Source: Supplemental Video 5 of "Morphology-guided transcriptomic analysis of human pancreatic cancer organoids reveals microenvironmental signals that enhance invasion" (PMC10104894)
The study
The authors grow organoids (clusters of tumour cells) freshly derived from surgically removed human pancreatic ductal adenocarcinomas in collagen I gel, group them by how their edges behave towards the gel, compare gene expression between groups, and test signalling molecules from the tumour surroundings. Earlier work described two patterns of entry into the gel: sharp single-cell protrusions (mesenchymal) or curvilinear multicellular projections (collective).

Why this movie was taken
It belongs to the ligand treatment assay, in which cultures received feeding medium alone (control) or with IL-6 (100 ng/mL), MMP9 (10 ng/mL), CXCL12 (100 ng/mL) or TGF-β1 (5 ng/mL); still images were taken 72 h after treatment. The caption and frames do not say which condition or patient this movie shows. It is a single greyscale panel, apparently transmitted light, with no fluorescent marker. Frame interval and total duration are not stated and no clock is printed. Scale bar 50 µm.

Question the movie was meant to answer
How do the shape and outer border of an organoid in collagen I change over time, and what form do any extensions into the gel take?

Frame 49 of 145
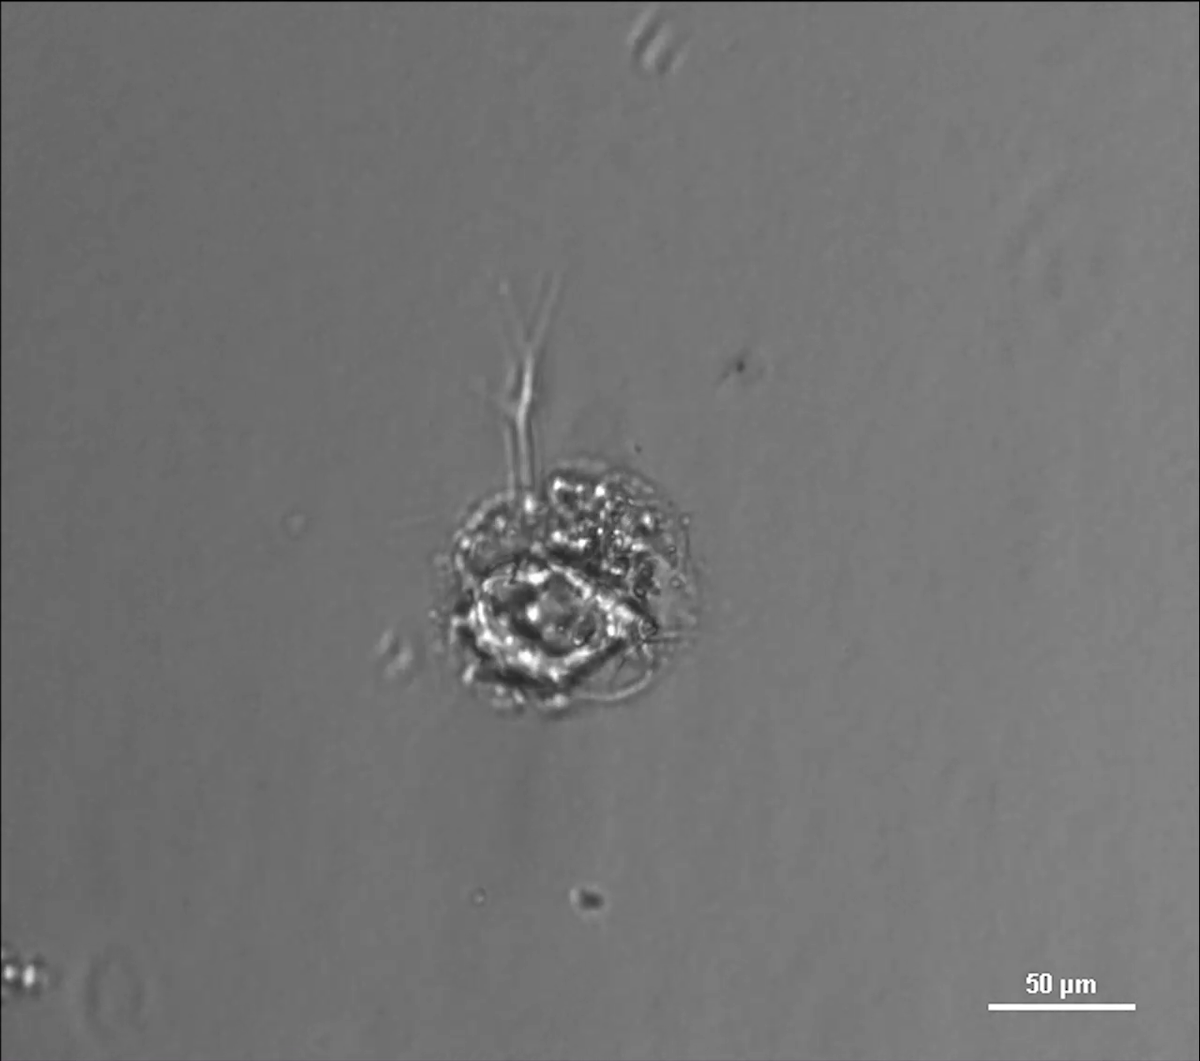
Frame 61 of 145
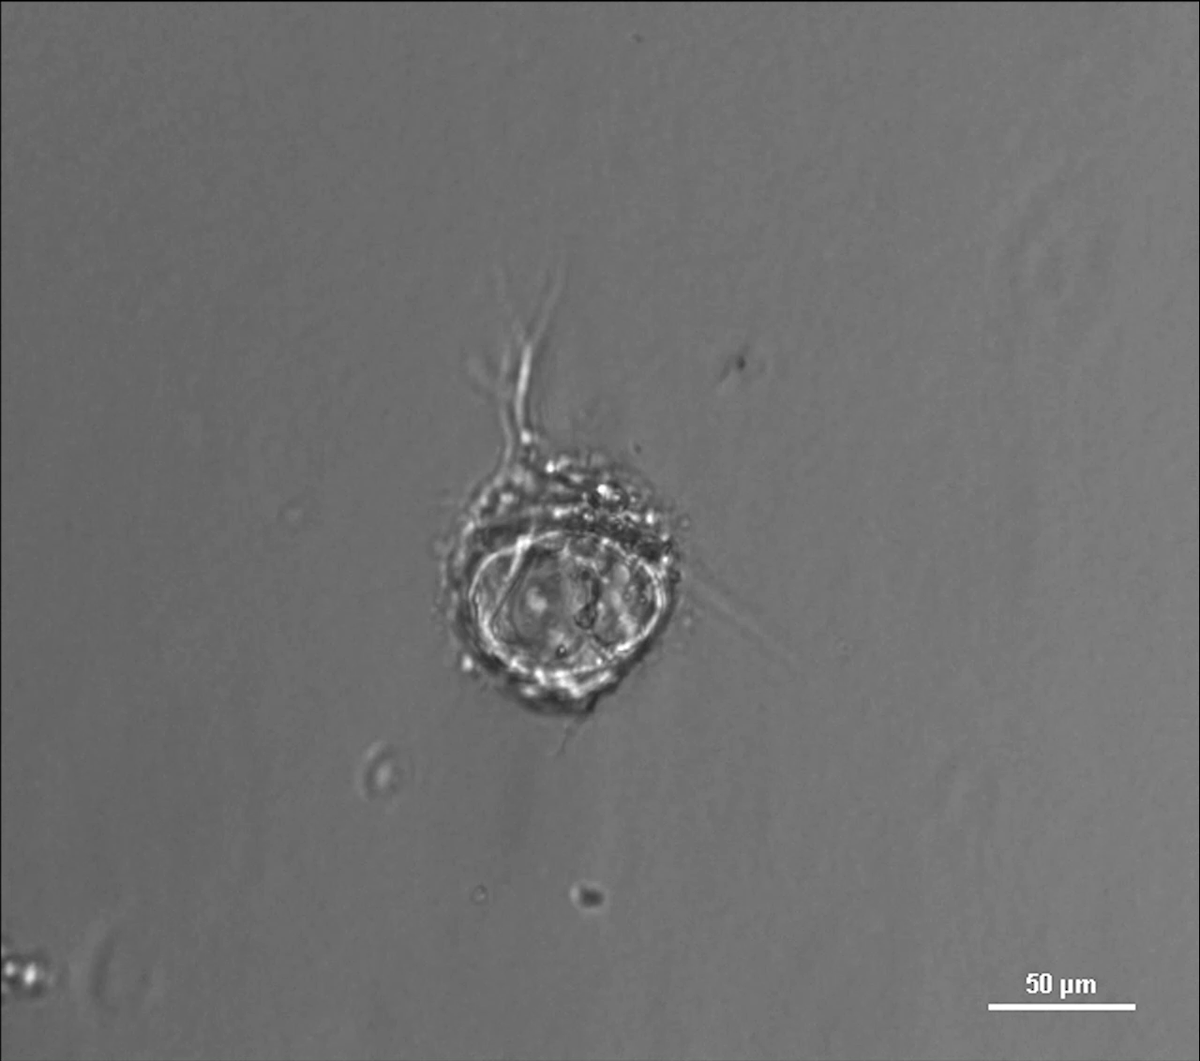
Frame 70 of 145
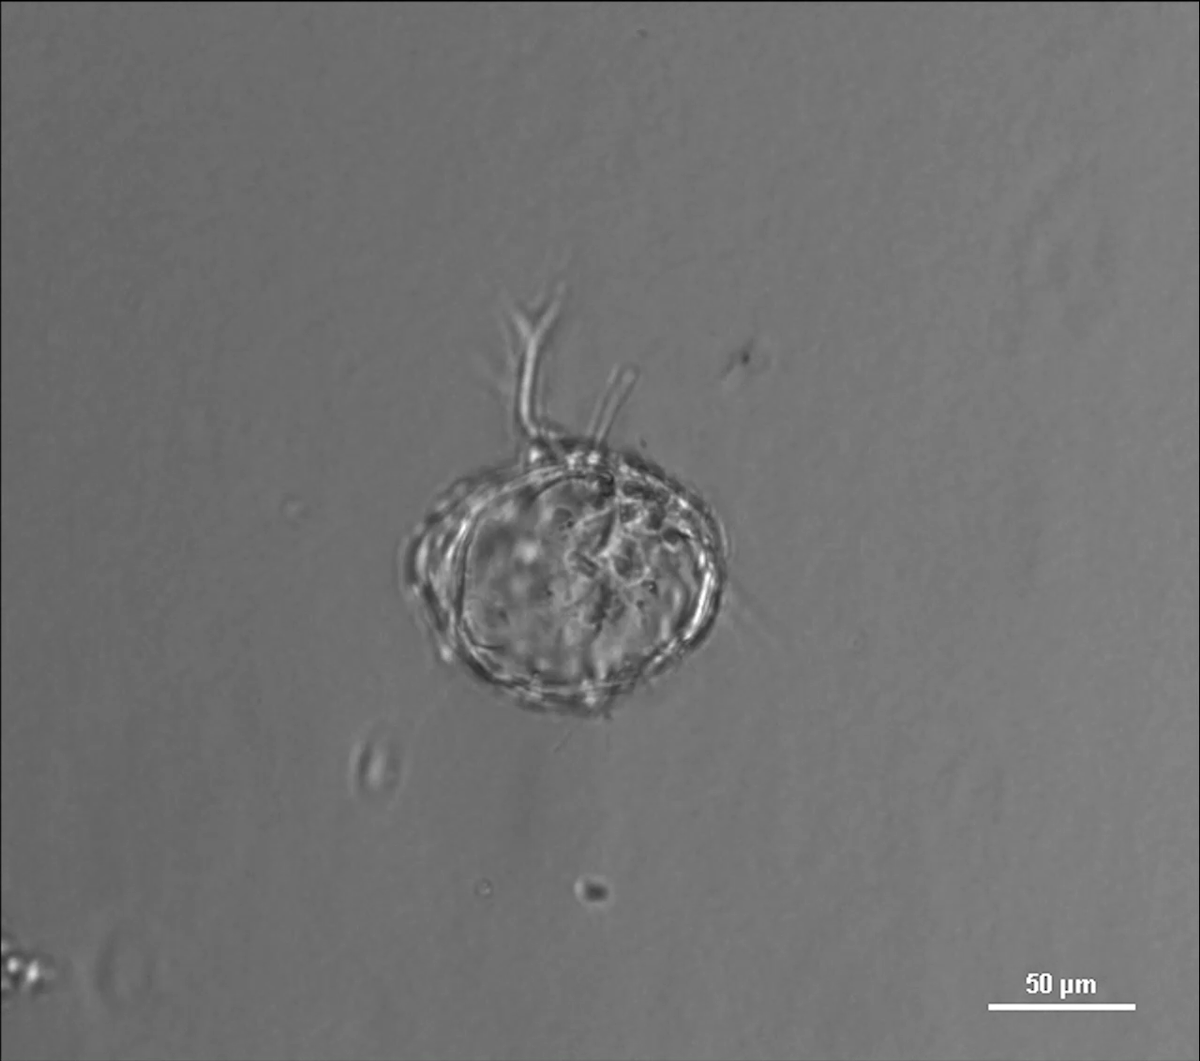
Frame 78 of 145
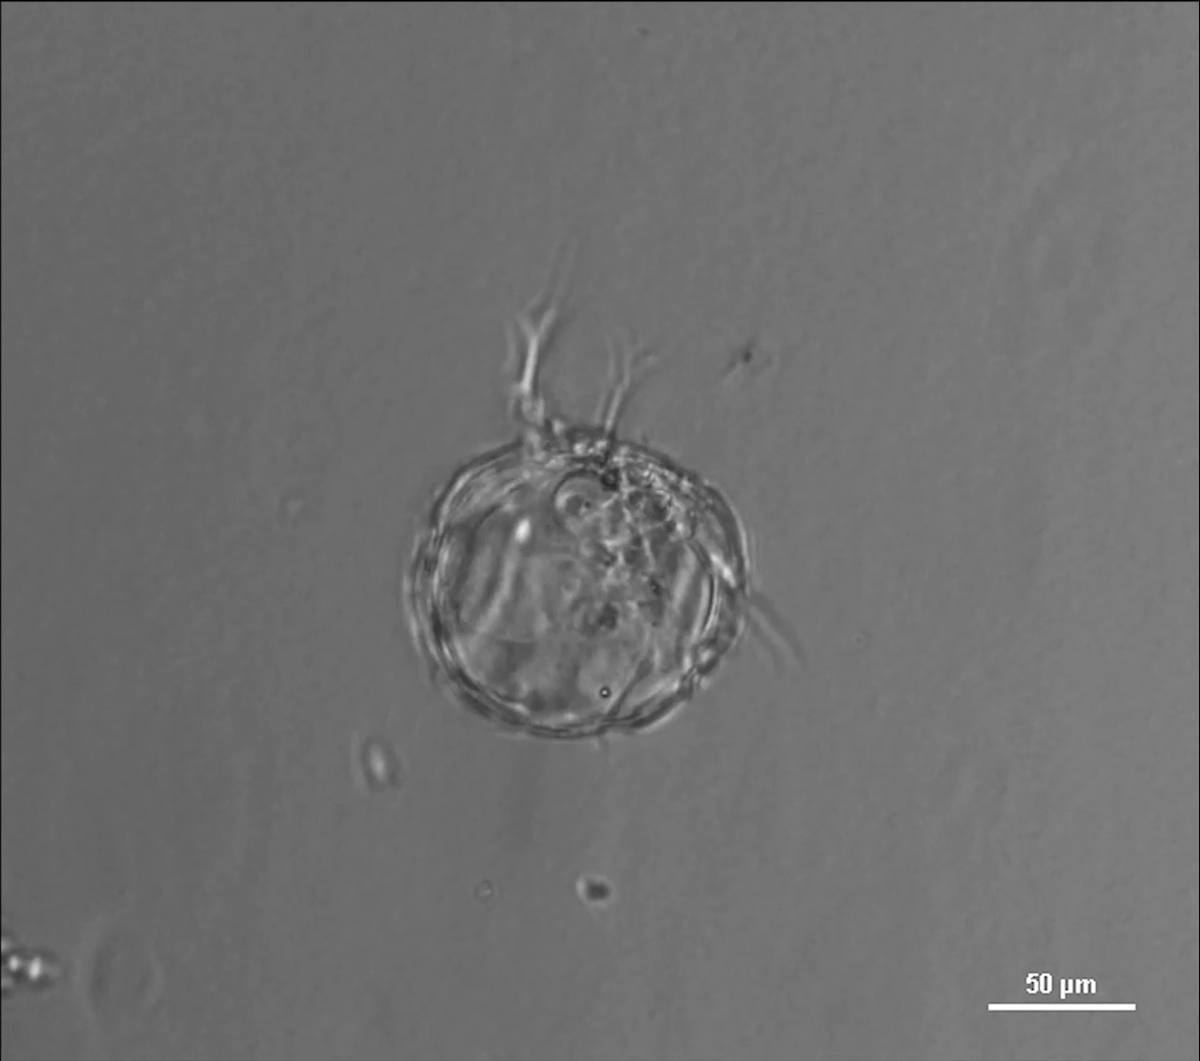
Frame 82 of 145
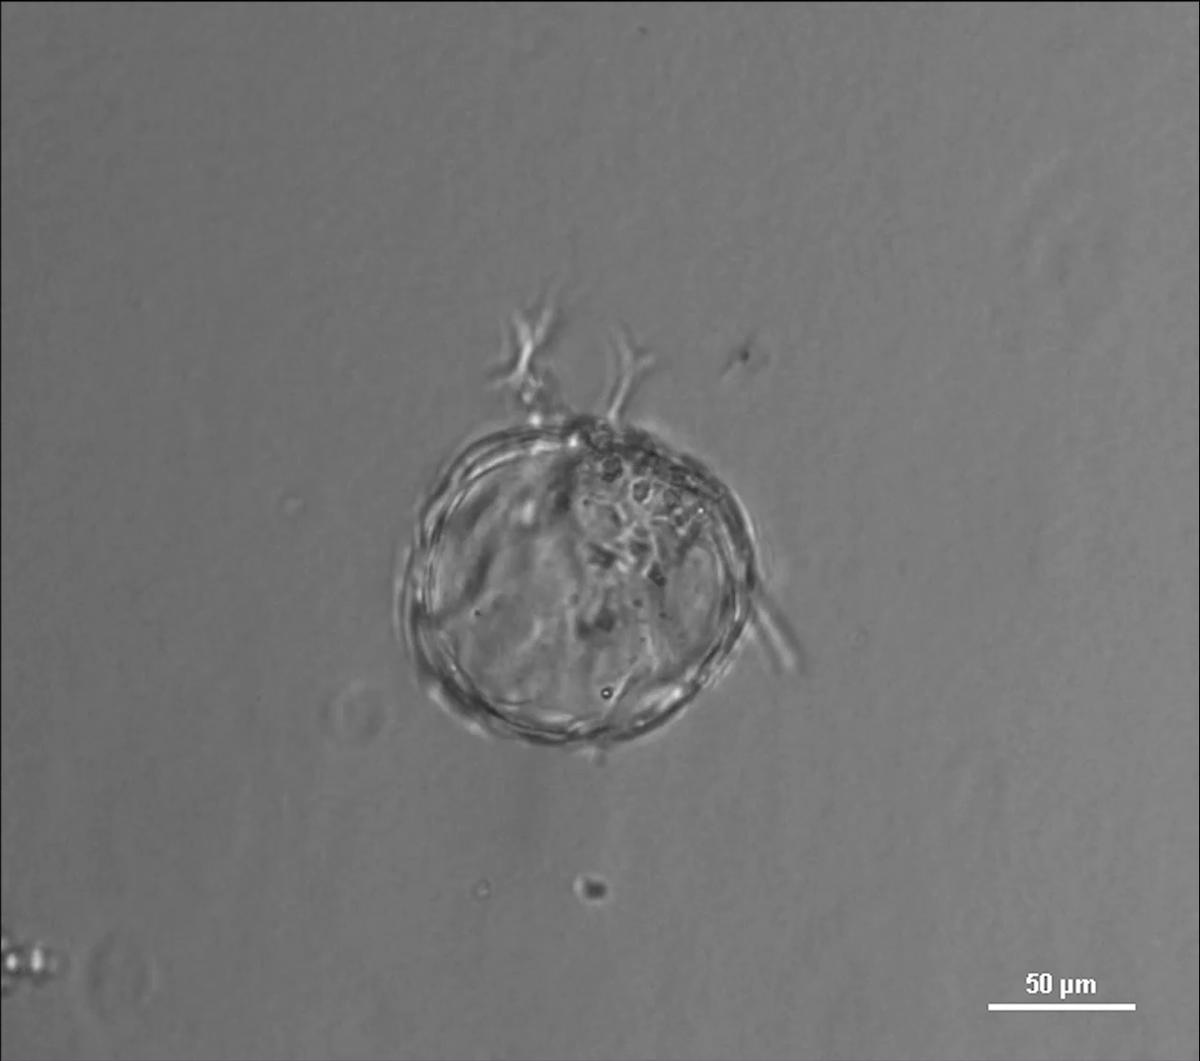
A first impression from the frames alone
Deflation reveals a second, outer layer that stays near the old border and carries the processes. Seen: at frames 46-50 and again at 120-128 the inner ring pulls away from a thin curved film and granular material. The side process runs smoothly into the film (121-124). A compact node with several arms appears there at 128-132. The stalk's lower strands also run along this layer. Inference: the apparent invasion may come from a separate outer population, such as wrapped stromal cells or delaminated tumour cells. The cystic epithelium itself would then stay closed. This matters because an invasion score based on outlines would credit the processes to the tumour epithelium. Alternatives are basement membrane, compacted collagen, or a gel cavity that recoils only partly after being stretched.

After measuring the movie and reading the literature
Shrinking tumour cyst exposes a separate outer layer
In one hollow pancreatic tumour organoid, each of two deflations pulled the inner wall away from a thin outer layer joined to some of the strands reaching into the gel, but no stain shows whether that layer is tumour cells, connective-tissue cells or matrix.

The tests that would settle this, a 3D membrane and nuclear label with keratin, stromal and laminin stains and tumour genotype, cannot be run on this movie. What follows concerns one organoid and two deflations.

The layer is there in both. After registration to two gel specks, an outer line lags while the bright inner ring retracts. On the right it settles at 38-40 µm from a fixed centre with the ring at 22-27 µm, and later at 53-61 µm with the ring near 30 µm. It covers only part of the circumference. It does not simply stay at the old border: the upper-right flanks recoil by 15-25% and stall, and the lower-right sheet later crumples.

Five extensions could be counted. Three join the outer layer. The side process leaves the outer film at 54-57, well away from the bright ring, and runs into the upper-right band at 121-126; the stalk and the second upper process also root outside the ring. One short spike at 49-57 sits on a corner of the ring itself and disappears, and the bottom spike is unresolved. So 'carries the processes' holds for some, not all, and only in projection. A compact node with several arms stays outside the ring at 128-141 and looks like a cell; the lower-right sheet does not.

I also asked whether the gel simply relaxes. The distance between the two specks changed by less than 1 µm while the border moved more than 10 µm. This speaks weakly against gel recoil, since the specks may lie outside the plane.

The paper's images offer an analogy. Supplemental Figure 3C and Video 3 show another organoid with a retracted core and a cavity wall bearing nuclei, OLR1 and weak, patchy keratin. That makes a cellular wall plausible but does not give its origin; stromal cells can be carried over. The other live movie shows no such layer, in a solid organoid that never deflates.

My best reading is a partly cellular layer, anchored to collagen, from which the epithelium peels (about 60%); an acellular film is the main rival. The text and captions read do not discuss it, and the border-based scores in Figure 6 and Supplemental Figure 4 carry no cell identity. Enwrapping of epithelial by mesenchymal-type cells is known (PMC10869726), so this is a new case of a known kind.

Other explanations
1) Acellular film or partly recoiling gel cavity (about 28%). For: thin crumpling lower-right sheet; partial recoil. Against: arms and node. Gel test run: speck separation was 190.3, 190.0, 190.4 and 189.7 µm at frames 37, 49, 109 and 126, under 1 µm change while the border moved more than 10 µm. This gives no sign of gel moving at the specks, but they may lie on the dish or out of plane, so it weakens the gel rival only slightly.
2) Basal sheets or retraction fibres of the same epithelial cells (about 12%). For: ring-corner spike at 49-57. Against: at 54-57 the side process starts on the outer film away from the bright ring, and the node is apart at 128-141; a bridge out of plane is not excluded.
3) Two heights of one cyst in projection: not fully excluded in a single plane; both structures are sharp together and the gap follows lumen size.
4) Drift or splicing: excluded as the cause.
5) Granular cap as dead cells or expelled contents: not excluded; granules are outside the ring from frame 1.

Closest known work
Nearest opened outside the source: PMC10869726: fibroblasts or mesenchymal-type cancer cells enwrap epithelial cancer spheroids under confinement. Same layout; differs in using engineered co-culture and no cyst deflation. Left as new: deflation making such a layer visible live in a patient-derived organoid, if it is cellular. PMC10104894 (source, passages read): static similar end state. PMC11269295 (opened at search passages): pancreatic cancer organoids in collagen, fluid-filled microlumens that grow and deflate; no separate outer layer in the passages read. PMC12123483 (opened at search passages): human pancreatic organoids in hypoxia; the search words found only reference-list entries. PMC10618488 and PMC9445099 not opened, abstract openings only. The source's reference 21 was not found in two searches.

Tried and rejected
The local-contrast edge detector was too noisy and often missed the ring. A line tracker for the side process at y = 690 stayed at blank-gel level before frame 75 even where the process is visible, and jumped later, so nothing rests on it. Colour ratios from 3D renderings are not protein levels. My first report read the ring-corner spikes at 51-57 as the start of the side process; close-ups show two different structures. Searches for the earlier organoid paper failed.

